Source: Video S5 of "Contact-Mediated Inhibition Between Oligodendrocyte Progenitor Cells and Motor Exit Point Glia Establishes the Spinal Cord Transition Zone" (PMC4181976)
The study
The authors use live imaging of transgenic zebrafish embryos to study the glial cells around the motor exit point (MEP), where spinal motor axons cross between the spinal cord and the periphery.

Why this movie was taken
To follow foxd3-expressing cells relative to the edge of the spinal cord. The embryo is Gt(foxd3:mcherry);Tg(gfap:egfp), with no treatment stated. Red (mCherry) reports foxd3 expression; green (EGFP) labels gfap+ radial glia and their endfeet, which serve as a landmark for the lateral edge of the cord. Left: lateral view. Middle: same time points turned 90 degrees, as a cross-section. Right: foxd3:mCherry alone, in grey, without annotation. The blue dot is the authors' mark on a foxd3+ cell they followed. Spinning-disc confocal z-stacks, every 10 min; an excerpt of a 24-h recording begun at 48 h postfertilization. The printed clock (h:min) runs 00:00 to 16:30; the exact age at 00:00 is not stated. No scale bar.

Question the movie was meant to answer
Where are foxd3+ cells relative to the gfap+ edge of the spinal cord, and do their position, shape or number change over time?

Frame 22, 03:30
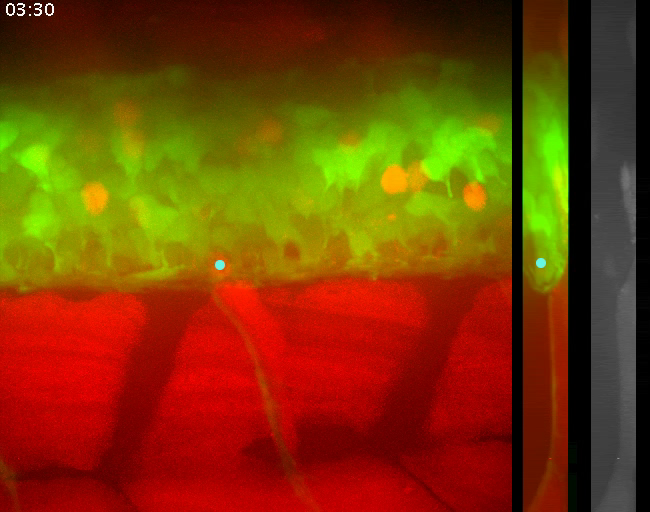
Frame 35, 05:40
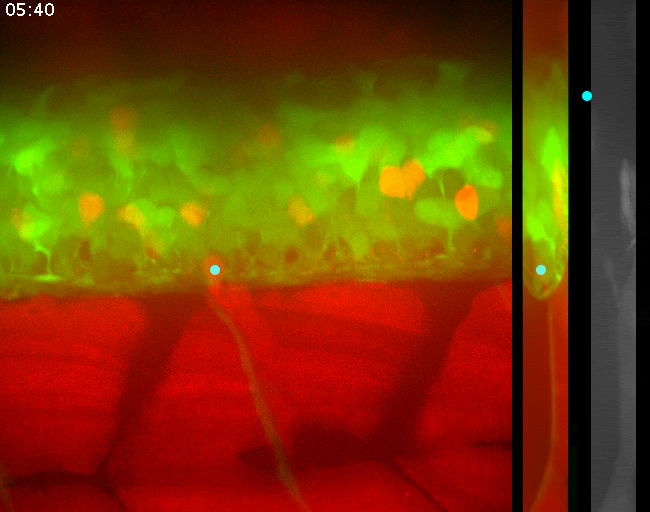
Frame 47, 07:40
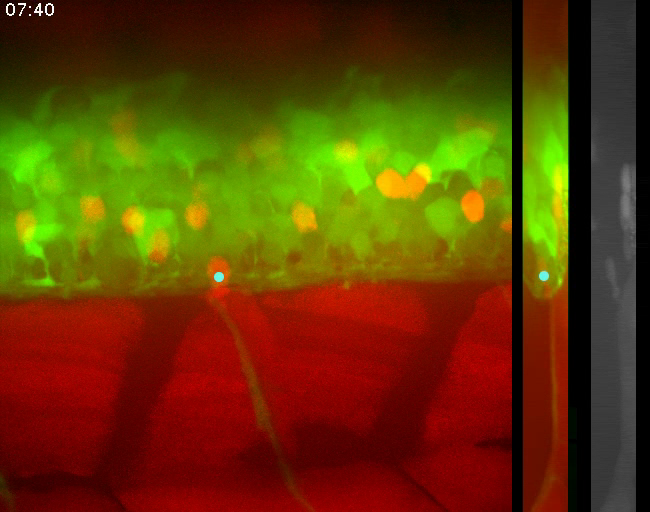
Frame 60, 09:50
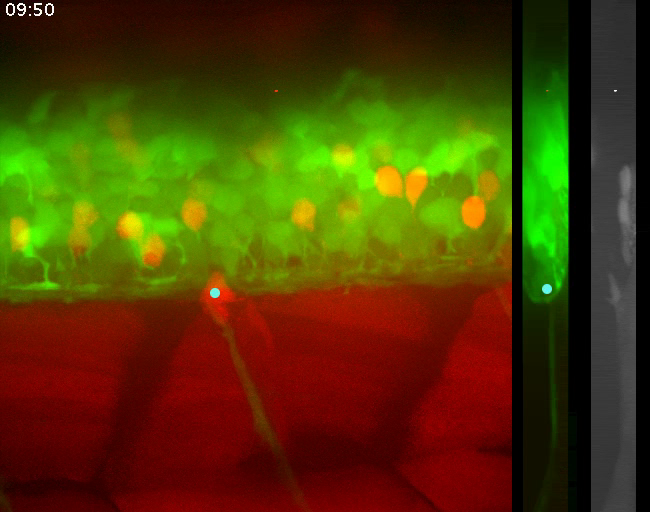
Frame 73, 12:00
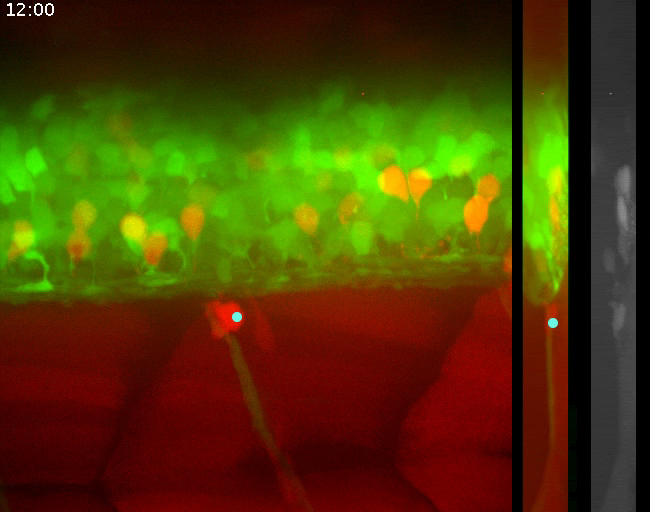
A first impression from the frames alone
The cell sets a broad foot outside the cord hours before its soma passes. Seen: short-lived reaches give way, at about 07:30 to 08:20, to a flattened mCherry+ foot just outside the gfap+ edge. The foot is wider than the neck joining it to the soma, which is still inside. The soma straddles the edge only near 09:50, forms an hourglass at 10:20 and is outside by 10:50. Inference: exit may have three stages, namely probing, stable anchoring outside, then pulling the soma or nucleus through. Foot formation, rather than the first protrusion, could be the commitment step. The foot could instead belong to a peripheral foxd3+ cell touching the exiting one.

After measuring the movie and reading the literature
Exiting glial cell spreads at the cord edge
In one filmed cell leaving the zebrafish spinal cord, a broad front end stayed at the cord's edge for about two and a half hours before the body slipped through in about 40 minutes, but the movie cannot show that the front was truly outside the cord or acted as an anchor.

The tests that would settle this finding could not be run: a basal-lamina marker, a membrane and nuclear label, or ablation of the foot. The available checks on whether the foot is outside the cord were undecided or against it. What follows rests on one cell.

That cell sits in the ventral cord above a motor root. Up to about 07:20 it throws out short extensions that shrink again. From frame 46 (07:30) a bright front is always present, widening from 16 px to 31 px by 09:50. The body then passes quickly: cell area below the half-maximum gfap edge goes from 30% at 10:00 to 88% at 10:30 and 100% at 10:50. So a broad front does precede the body by about two and a half hours.

Two parts of the description weaken on measurement. First, a foot on a narrower neck is clear for less than an hour (frames 46-50). After that the cell is a cone whose centre creeps toward the edge and slips back at 10:00. This looks more like slow wedging than a body waiting behind a fixed anchor. Second, a half-maximum edge puts the foot outside, but a lower threshold moves the edge about 10 px and puts nearly all of it inside through 09:40. In cross-section the foot lies at or inside the lower gfap contour until the body passes, though cord tilt may smear that contour. The safe statement is that the front spreads at or within the endfoot layer.

The foot probably belongs to the exiting cell: it grows out of the soma and leaves no second bright body. Against this, total signal rises by about half between 07:30 and 10:50, so a touching second cell is not excluded.

Other exits are mixed. Of two more that could be resolved, Video S2 shows signal on both sides of the rim for about two hours, with possible overlap, and the left exit in Video S4 has only a slender process before the soma follows. No general rule follows.

The source paper pictures the structure: Fig 5A at 06:40 has its arrow on the foot under 'traversing MEP', while the text says only that cells squeeze through. Later work shows these cells stall at the boundary when metalloproteinases are blocked, and stable invasive structures are known for pioneer axons entering the cord.

What remains new is the order and timing in one cell. Anchoring, pulling and commitment are untested.

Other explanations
1. Stable peripheral anchor that commits the cell and pulls the soma (about 10%; may coexist with the best explanation). For: no full retraction of the front after f46. Against: the front keeps changing shape, the soma creeps, the cell shifts back at f61, and the S4 left exit has no such foot. Untested directly.
2. The foot is, or includes, a second peripheral foxd3+ cell (about 10%). For: crest-derived foxd3+ signal lies next to it (Fig 5A arrowhead), two lobes at f63-65, total signal rises about 49% from f46 to f66. Against: the foot grows from the soma, is brighter than the crest signal, and only one bright rounded cell remains.
3. Projection and display effect on location (about 40% that the foot was within, not beyond, the endfoot layer at 07:30-09:20; a separate question from 1, 2 and 4). For: two edge definitions differ by about 10 px, and the cross-section puts the foot at or inside the contour. Against: the authors draw it below their lateral dashed line.
4. Cell division as the cause of the two lobes at f63-65 (about 5%). For: two similar lobes. Against: the upper lobe shrinks into a lamella within about 20-30 min, with no second soma.

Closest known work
Nearest: PMC4181976 (source, opened in passages): same cell and foot pictured in Fig 5A. What is left as new is only the sequence and timing in one cell (front present about 2.5 h before passage).
PMC7886336 (opened in passages): same cell type and reporter; MEP glia stall at the CNS/PNS boundary when MMPs are inhibited (8.58% exited by 55 hpf versus 90.61% in controls). Same: a separable border step. Differs: no foot described in the passages read; videos not viewable.
PMC6362287 (opened in passages): pioneer sensory axons need stable actin-rich invasive structures to enter the cord. Same: an invasive structure precedes crossing. Differs: growth cone, inward direction, no soma.
PMC10605924 (not opened, search abstract only): cancer cells extend long protrusions through basement membrane.
PMC6190867 and PMC10562931 (opened in passages): reviews; no foot-before-soma stage found there.

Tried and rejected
- Half-maximum lateral edge alone as the boundary: rejected, because a 20% threshold moves it by about 10 px, the whole depth of the foot.
- Gradient edge: unstable, jumping by 10-20 px between columns.
- Row-background whole-cell thresholding before f42: unusable in many frames because muscle or crest background merges with the cell (f30-35 give 38-44 px 'feet').
- Signal conservation as proof of one cell: rejected, because total signal rises by about 49% from f46 to f66.
- Physical scale: not computed; lengths are in pixels.
- S4 right exit as a repeat: rejected, since axons share the label.

